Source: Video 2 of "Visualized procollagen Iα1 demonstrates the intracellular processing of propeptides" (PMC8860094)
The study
The authors put fluorescent tags into human type I pre-procollagen alpha-1, express it in cultured cells, and follow the parts of the protein by live imaging, immunostaining and Western blots.

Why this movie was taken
It is a closer confocal view of living NIH3T3 mouse fibroblasts expressing the construct Gr-CC. Gr-CC carries GFP (green) in the repeating structure domain, the part that forms the collagen triple helix, and mCherry (red) in the C-propeptide at the end of the chain. Yellow means green and red signals overlap. Grey is the transmitted-light (differential interference) image, in which cells without visible fluorescence can also be seen. No drug treatment is mentioned for this movie. Single panel, Zeiss LSM880, 20x objective. The printed clock runs from 2740.1 s to 4040.2 s over 131 frames, about 10 s apart. Scale bar 20 µm.

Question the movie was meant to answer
Where in the cell are the green and red tagged parts, do they stay together or not, and how do the labelled particles move over time?

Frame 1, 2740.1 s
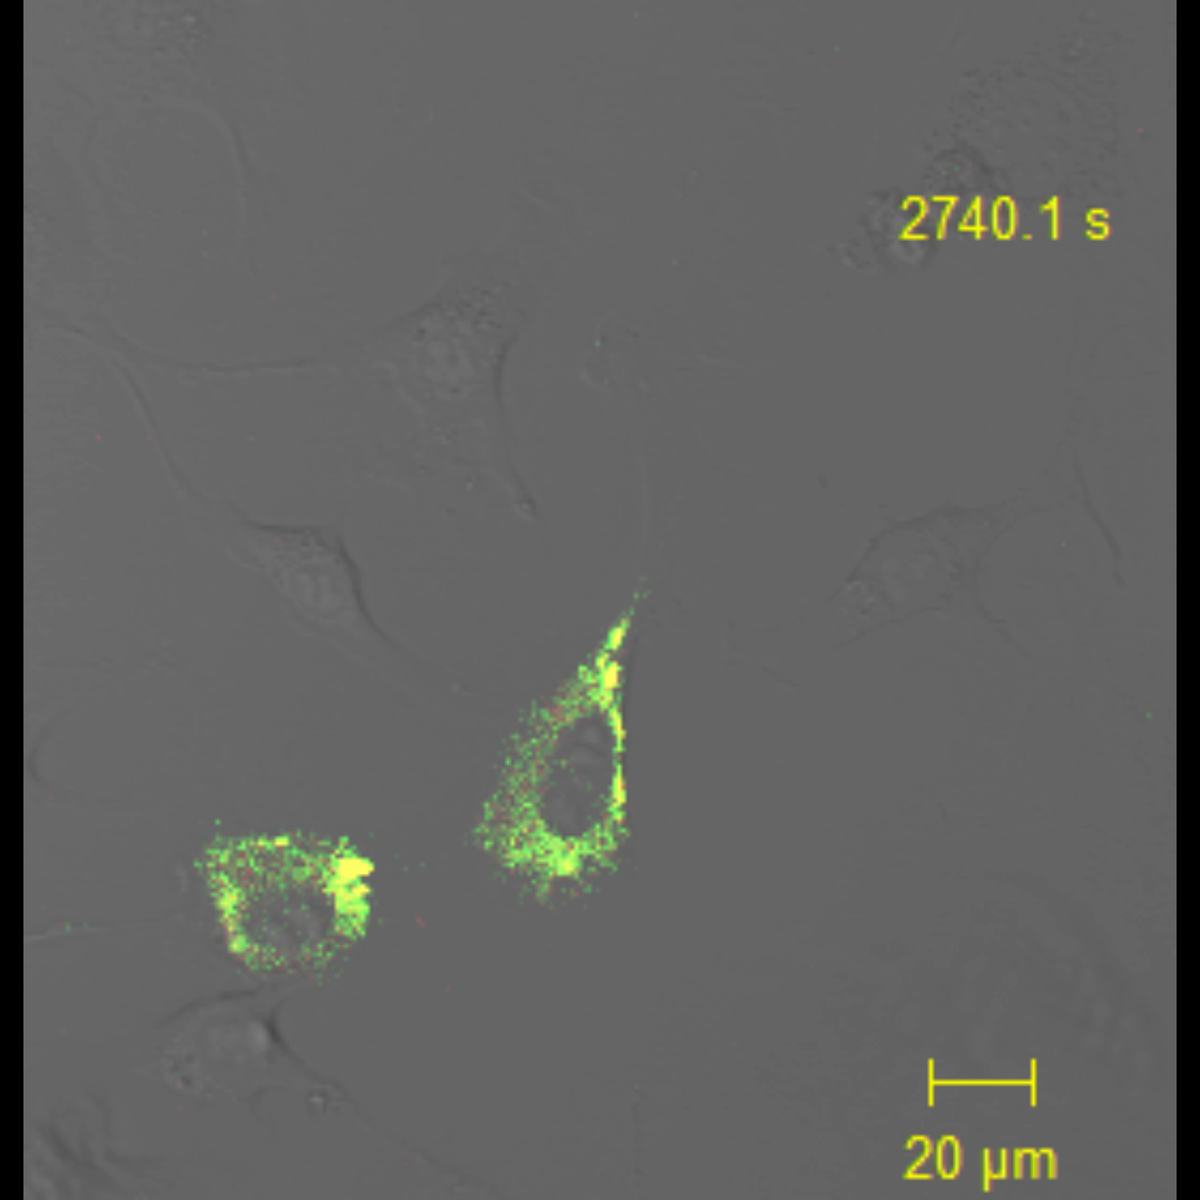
Two of the fibroblasts in this field are making tagged procollagen, while their neighbours, visible only in transmitted light, show no detectable signal. In fibroblasts generally, pre-procollagen chains enter the ER, where the C-propeptides bring three chains together and the helix then zips up toward the N-terminus. Procollagen passes through the Golgi and is exported, and BMP1/tolloid-like proteases remove the C-propeptide (PMC8103548); whether that happens outside the cell or already inside it has been debated. Gr-CC can test this, because GFP stays with the helix domain and mCherry with the C-propeptide: an intact chain carries both, whereas cleavage lets them part.

At this moment both cells hold a large intracellular pool. GFP fills a fine, granular meshwork around a dark nucleus, as expected for ER and small carriers, although no organelle marker confirms this, and mCherry follows the same territory more dimly. The two coincide most strikingly in a dense, two-lobed mass beside the nucleus of the compact cell, and in the elongated cell along one flank of the nucleus and into the tapering process. These are probably stores of uncleaved procollagen in Golgi or swollen ER. GFP is at the top of its display range there, however, so the stronger overlap does not by itself mean that the stores are intact and the GFP-dominated meshwork cleaved. The scattered mCherry-only specks are too few and isolated to count as freed C-propeptide. One frame cannot show movement.

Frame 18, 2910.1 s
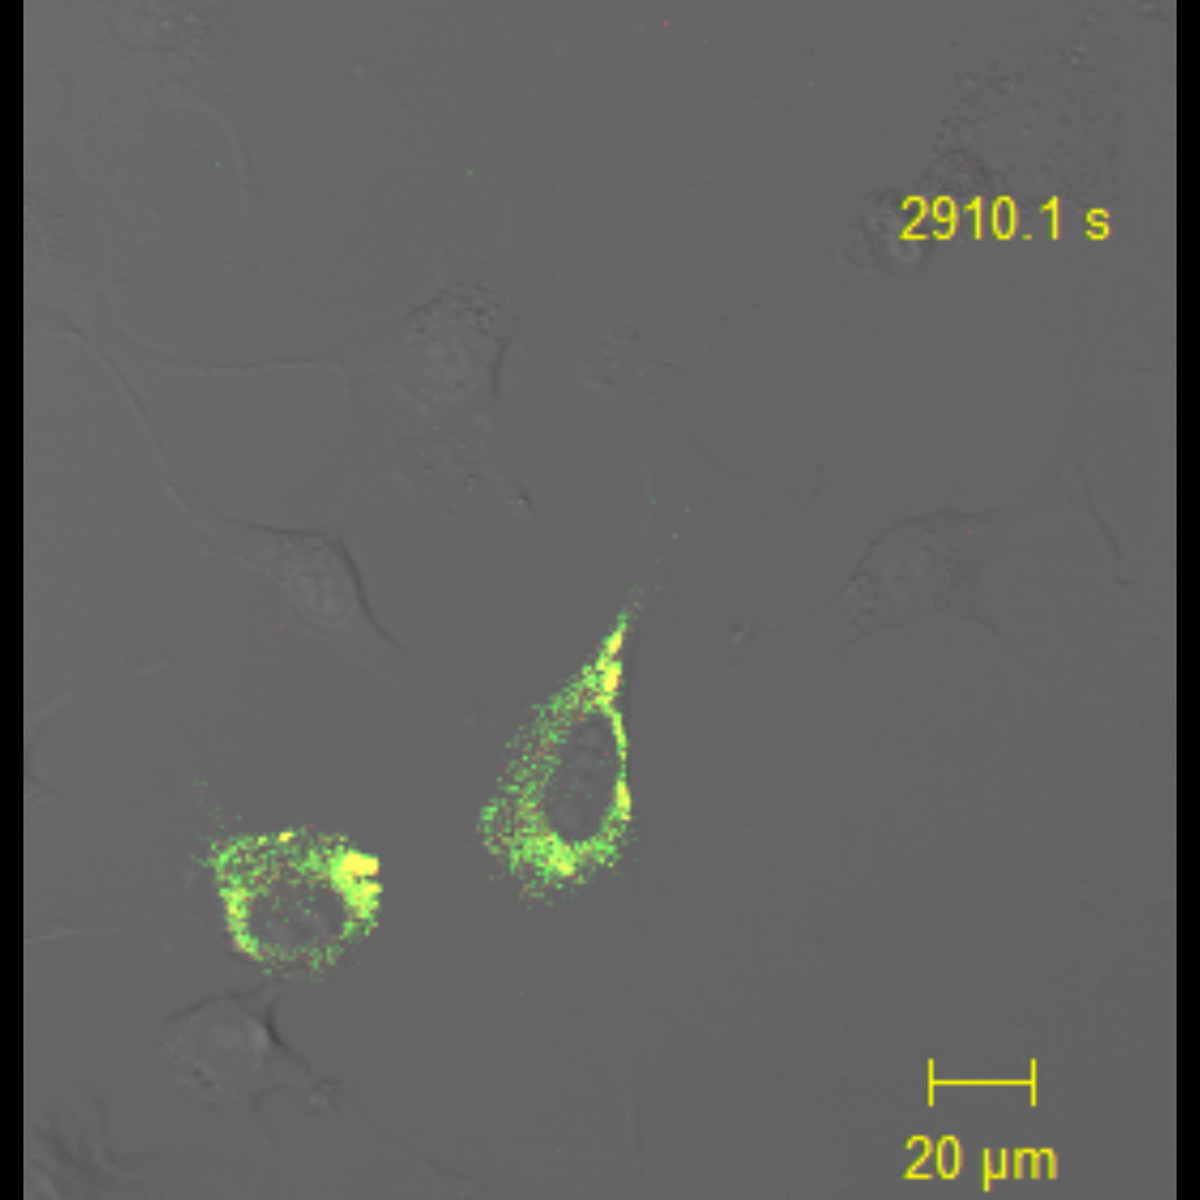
The compact fibroblast is already creeping toward the elongated one and takes its procollagen store with it. Over nearly three minutes its nucleus and dense mass shift together by 1.2–1.5 µm, the leading side advances nearly 2 µm and much of the opposite boundary draws in by about 1 µm, so this is slow cell displacement, probably actomyosin-driven, rather than vesicle transport. A small double-labelled body on its upper margin moves about 1 µm as well. The elongated cell does not travel, but its nucleus and the lower end of its flank material slide about 1 µm toward the broad end. GFP and mCherry stay together in all these stores. That fits a slowly exchanging or retained pool, although steady brightness cannot reveal turnover.

The fine meshwork looks different in each image, but much of that flicker is detector noise: its coarser pattern survives from image to image and changes only over minutes, as an ER network with slowly shifting contents would. Fast carriers could still cross it unseen, since in other animal cells even ER exit sites can slide at about 0.5 µm per second (PMC7390636), about 5 µm between these images. The mCherry-only specks appear in single images and do not recur at the same site, so they give no evidence of freed C-propeptide. No secretion event is evident.

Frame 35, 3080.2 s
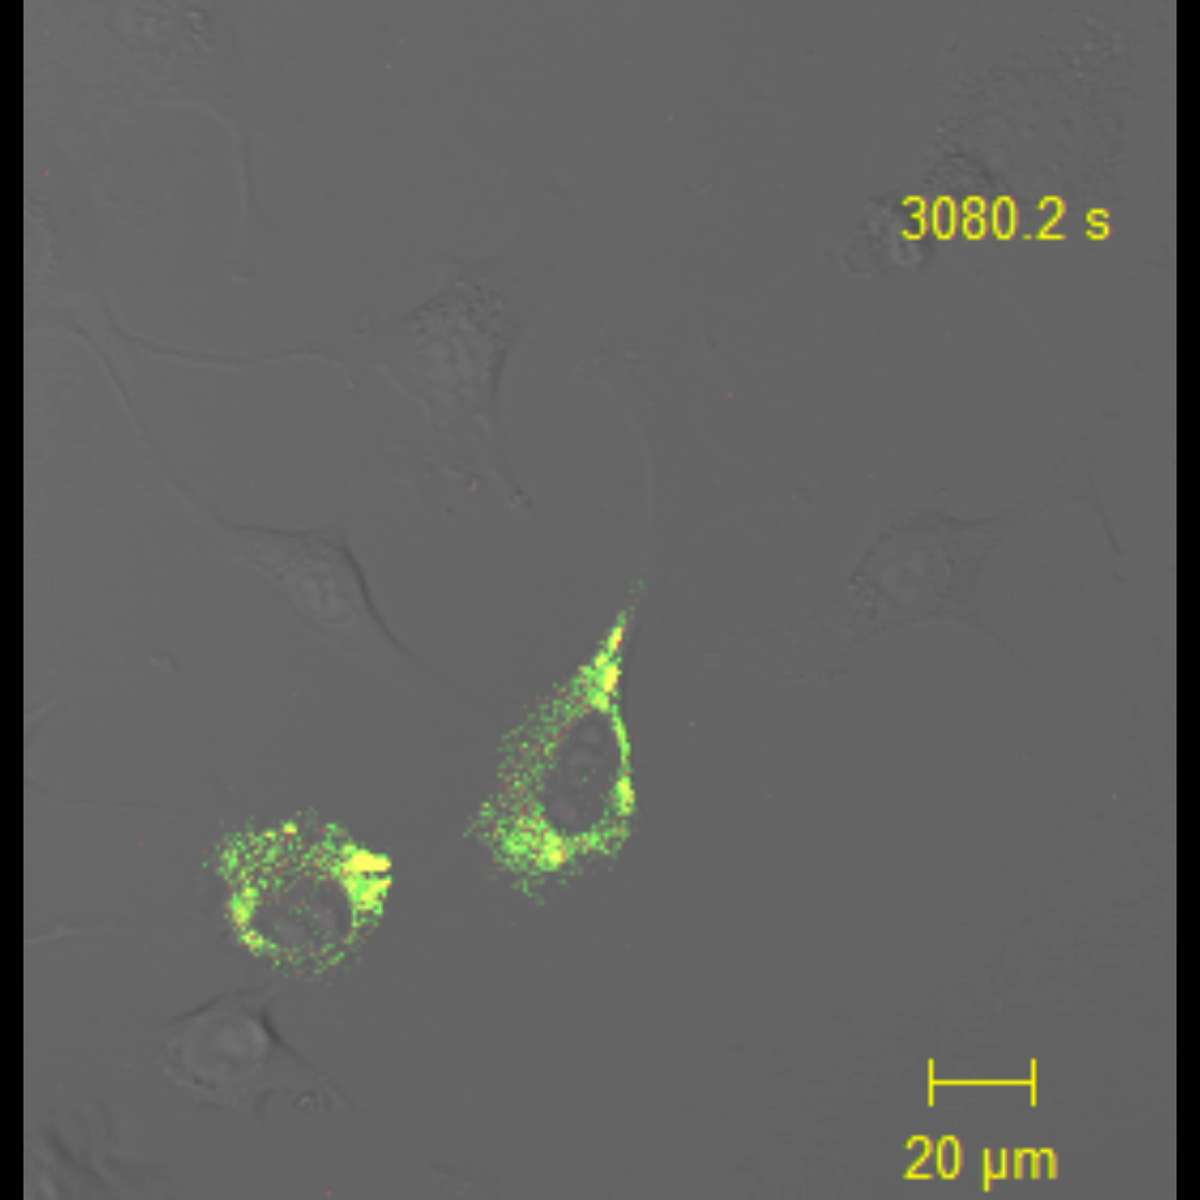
The compact fibroblast keeps shifting as a whole at much the same slow pace and carries its procollagen store with it. Its nucleus and the dense mass move a further 1.2–1.6 µm toward the elongated cell, while still neighbours rule out simple stage drift. The leading side advances about 2 µm and most of the rear boundary draws in by 1–2 µm, as expected for slow actomyosin-driven crawling. The mass extends further toward the cell edge and its two lobes become more distinct, as a cisternal or clustered compartment might when remodelled. Both lobes retain GFP and mCherry, so this reshaping shows no resolvable separation of helix domain and C-propeptide.

The elongated fibroblast rearranges its broad end: the margin facing the compact cell advances about 1 µm while the far edge draws in by 1–3 µm. A double-labelled patch beneath the nucleus moves with this by about 3 µm, toward the compact cell and upward along the nuclear rim. The nucleus begins to move back toward the tapering process, by nearly 1 µm. On its flank two double-labelled concentrations start to converge, from about 13 to 10 µm apart, while the process store holds its position. Cytoplasmic flow or cortical contraction could carry these compartments. No labelled material is seen leaving either cell, although single small carriers could escape detection at this resolution.

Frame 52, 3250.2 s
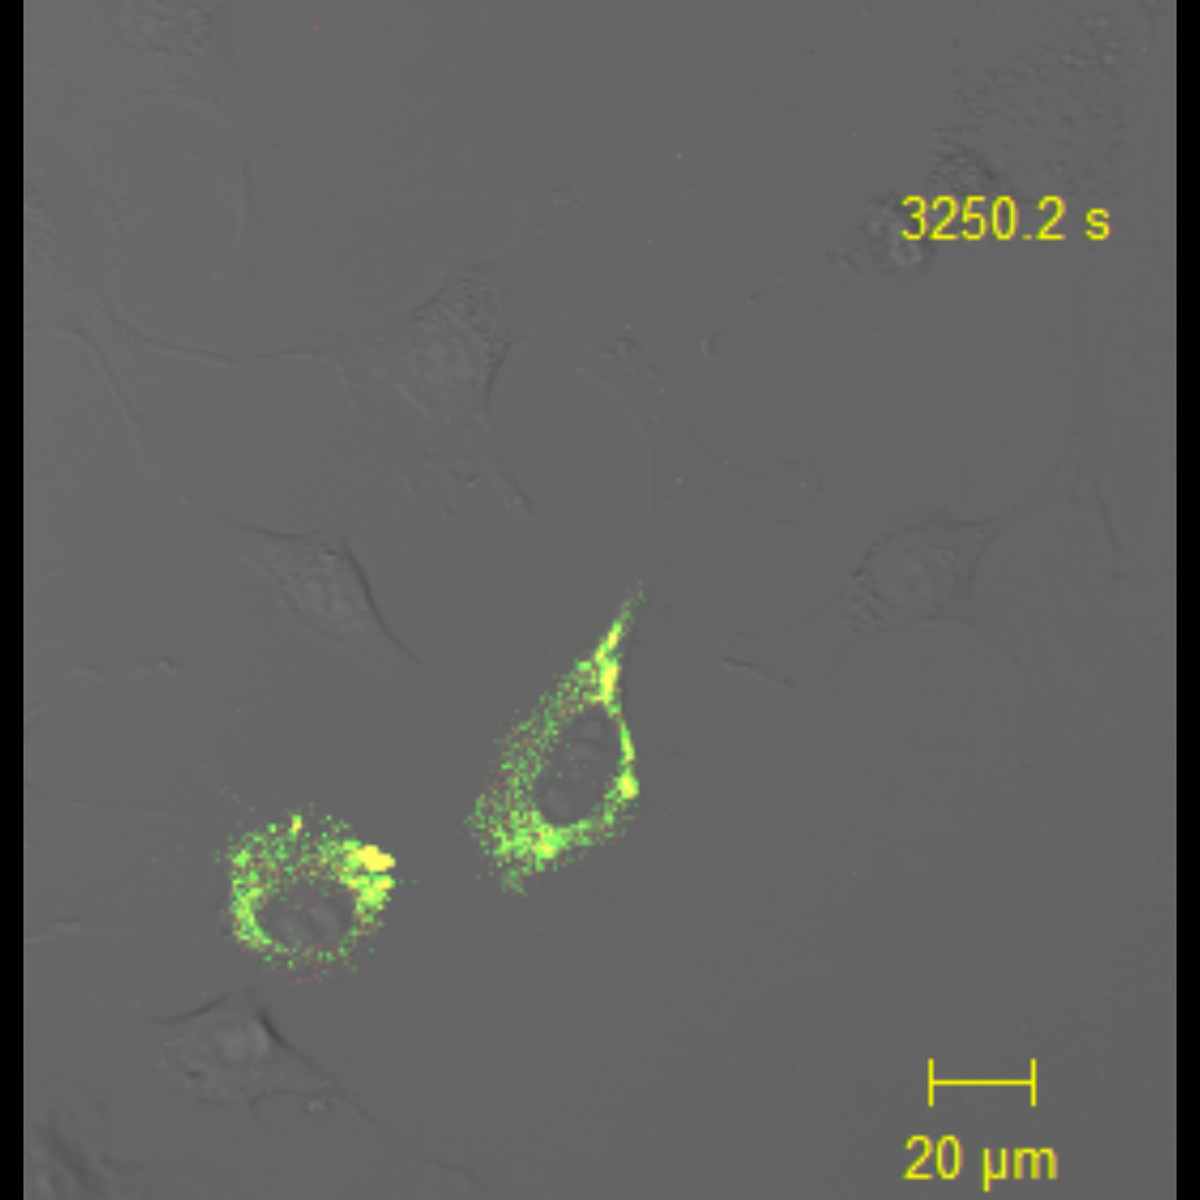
The compact fibroblast is drawing in its cytoplasm on the side away from the elongated cell. Over 170 s the upper part of the GFP-rich boundary there retreats gradually by 2–3 µm, while the part beside the nucleus hardly moves, and the opposite side advances about 1 µm with the nucleus close behind. This continues the earlier drift and resembles slow, uneven rear retraction by actomyosin, although the signal marks procollagen-containing cytoplasm rather than the membrane itself.

Within the leading side, the upper lobe of the dense store rounds up and the gap between the lobes shifts, but both stay double-labelled. The small GFP- and mCherry-positive body at the cell's upper margin persists and moves with that margin. It is probably a tethered or slow compartment, and any cleavage inside it has not separated the two domains resolvably.

In the elongated fibroblast, the two flank concentrations draw together, from about 10 to 7 µm apart: the upper streak slides toward the broad end while the lower one gathers into a more distinct spot, and labelled material begins to fill the gap. The nucleus moves a further 1.4 µm toward the tapering process and the far edge of the broad end draws in by up to 3 µm. Contraction of that edge, with membrane redistributing along the nuclear flank, would explain these changes together. No release from either cell is evident.

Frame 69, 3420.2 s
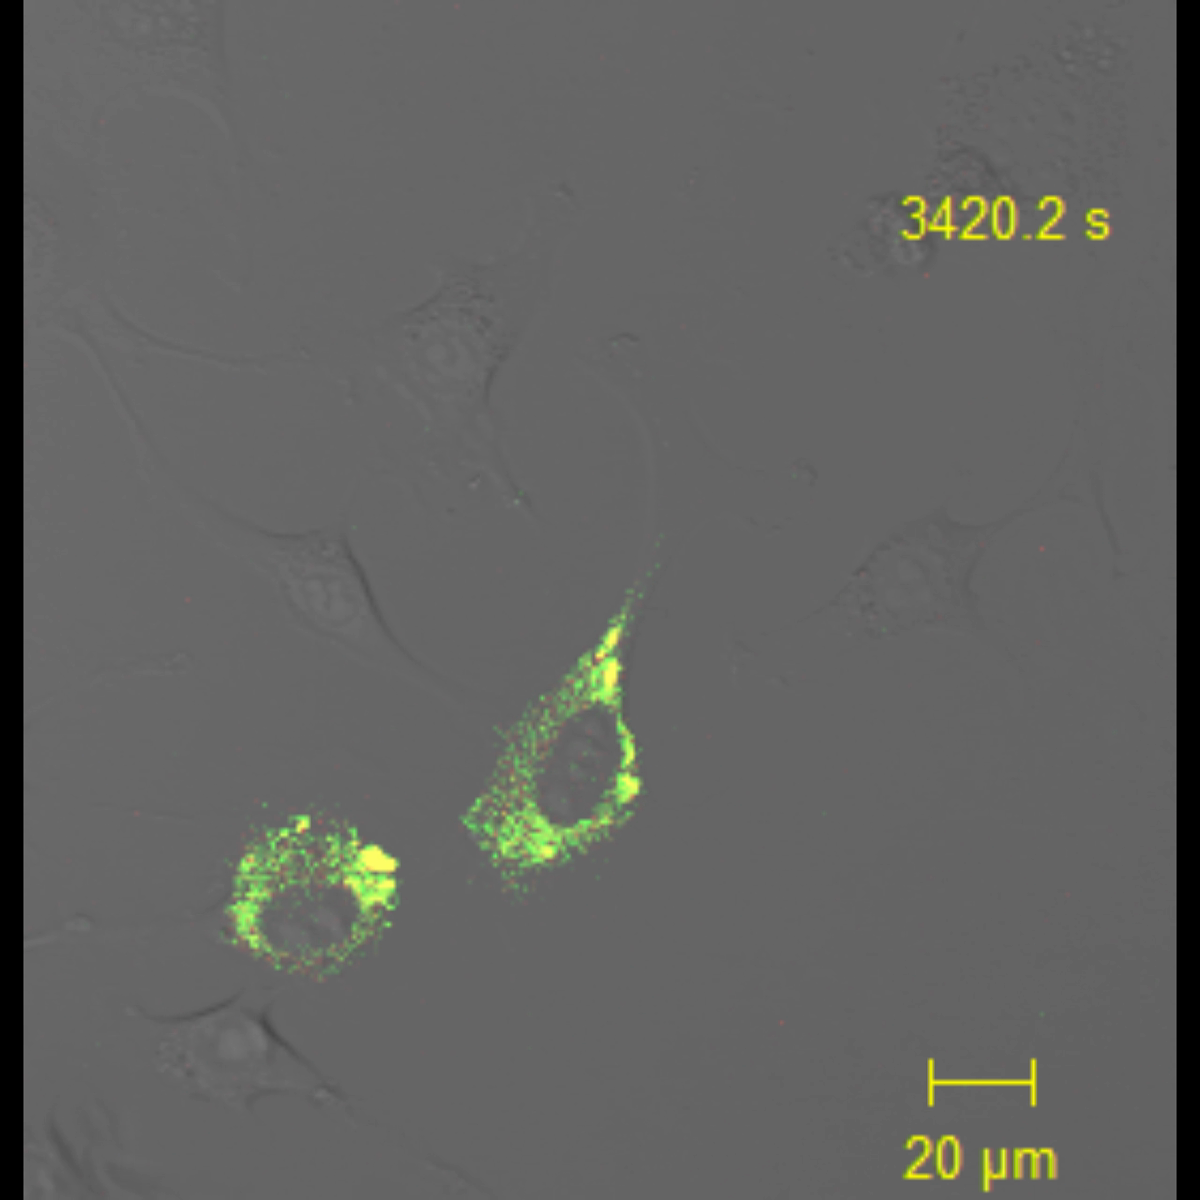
The compact fibroblast's nucleus now stalls while the cytoplasm around it keeps shifting. Its dense store moves about 1 µm toward the elongated cell, and the small body on the upper margin moves slightly more. The nucleus, by contrast, gains almost nothing in that direction and slides under 1 µm away from the upper margin. The two compartments therefore no longer simply ride with the whole cell; local spreading of the leading cortex, or slow positioning along microtubules, could carry them. Rear retraction is uneven, with the upper part of the GFP-rich boundary drawing in by 1–2 µm while the part beside the nucleus hardly moves. The store's lower lobe looks less separate at the end, but the gap varies between images, so fusion cannot be claimed.

The elongated fibroblast spreads its GFP-rich cytoplasm by about 1 µm at the broad end, toward the compact cell, while its nucleus, flank material and process store stay nearly still. Local protrusion carrying ER and small carriers outward would explain this. More labelled material also occupies the thin process than before. Individual specks there come and go without a sustained outward run, so this could be carriers entering, ER extending or the process coming slightly further into focus. GFP and mCherry remain together in the large stores.

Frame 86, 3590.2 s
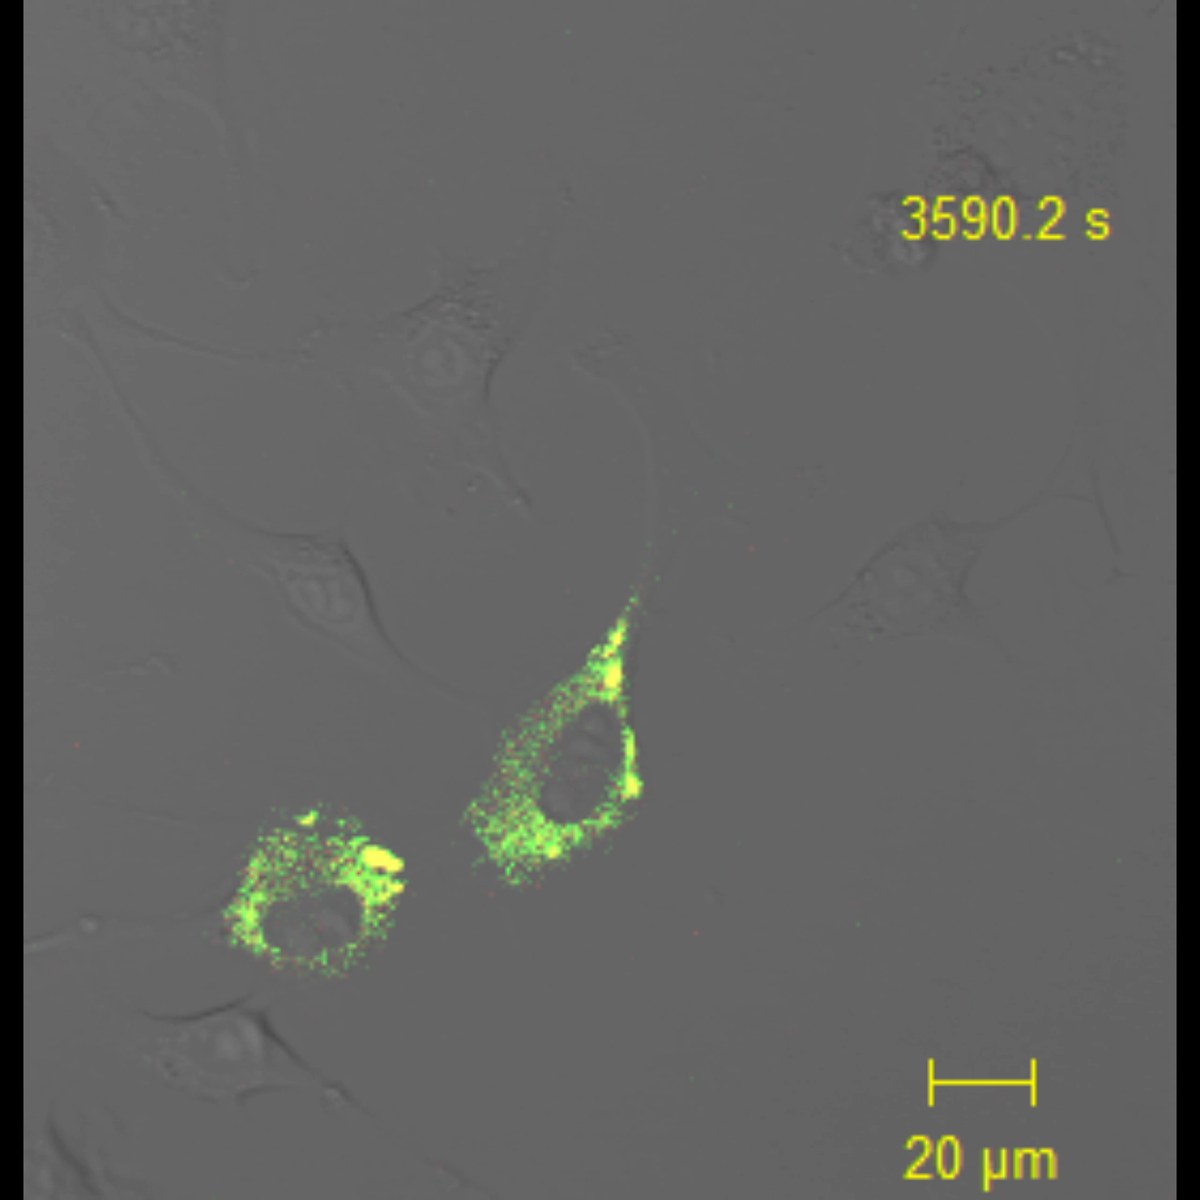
The compact fibroblast rearranges its cytoplasm around a nucleus that moves less than 1 µm. The dense store shifts about 1 µm toward the elongated cell and the small body at the upper margin moves slightly more, obliquely toward the same side and the upper edge. The rear behaves in two ways: its upper part still retreats by about 1.5 µm, while the part beside and below the nucleus pushes outward by nearly 1 µm. Local contraction and local spreading probably act on different parts of one cortex and carry these compartments along, although organelle repositioning along microtubules is also possible at this slow pace.

The store's lobes part slightly as the interval proceeds, their centres moving from about 3.8 to 4.3 µm apart, and the lower one ends as a narrow finger with a smaller bright area. This argues against the fusion I left open earlier and suggests remodelling of neighbouring compartments that remain closely apposed. Both lobes keep GFP and mCherry, so changing compartment shape still does not part the helix domain from the C-propeptide resolvably.

The elongated fibroblast's broad end stops advancing and draws in slightly. Its nucleus, both flank concentrations and the process store hold their places, so its larger compartments are mechanically quiet here. No export is evident.

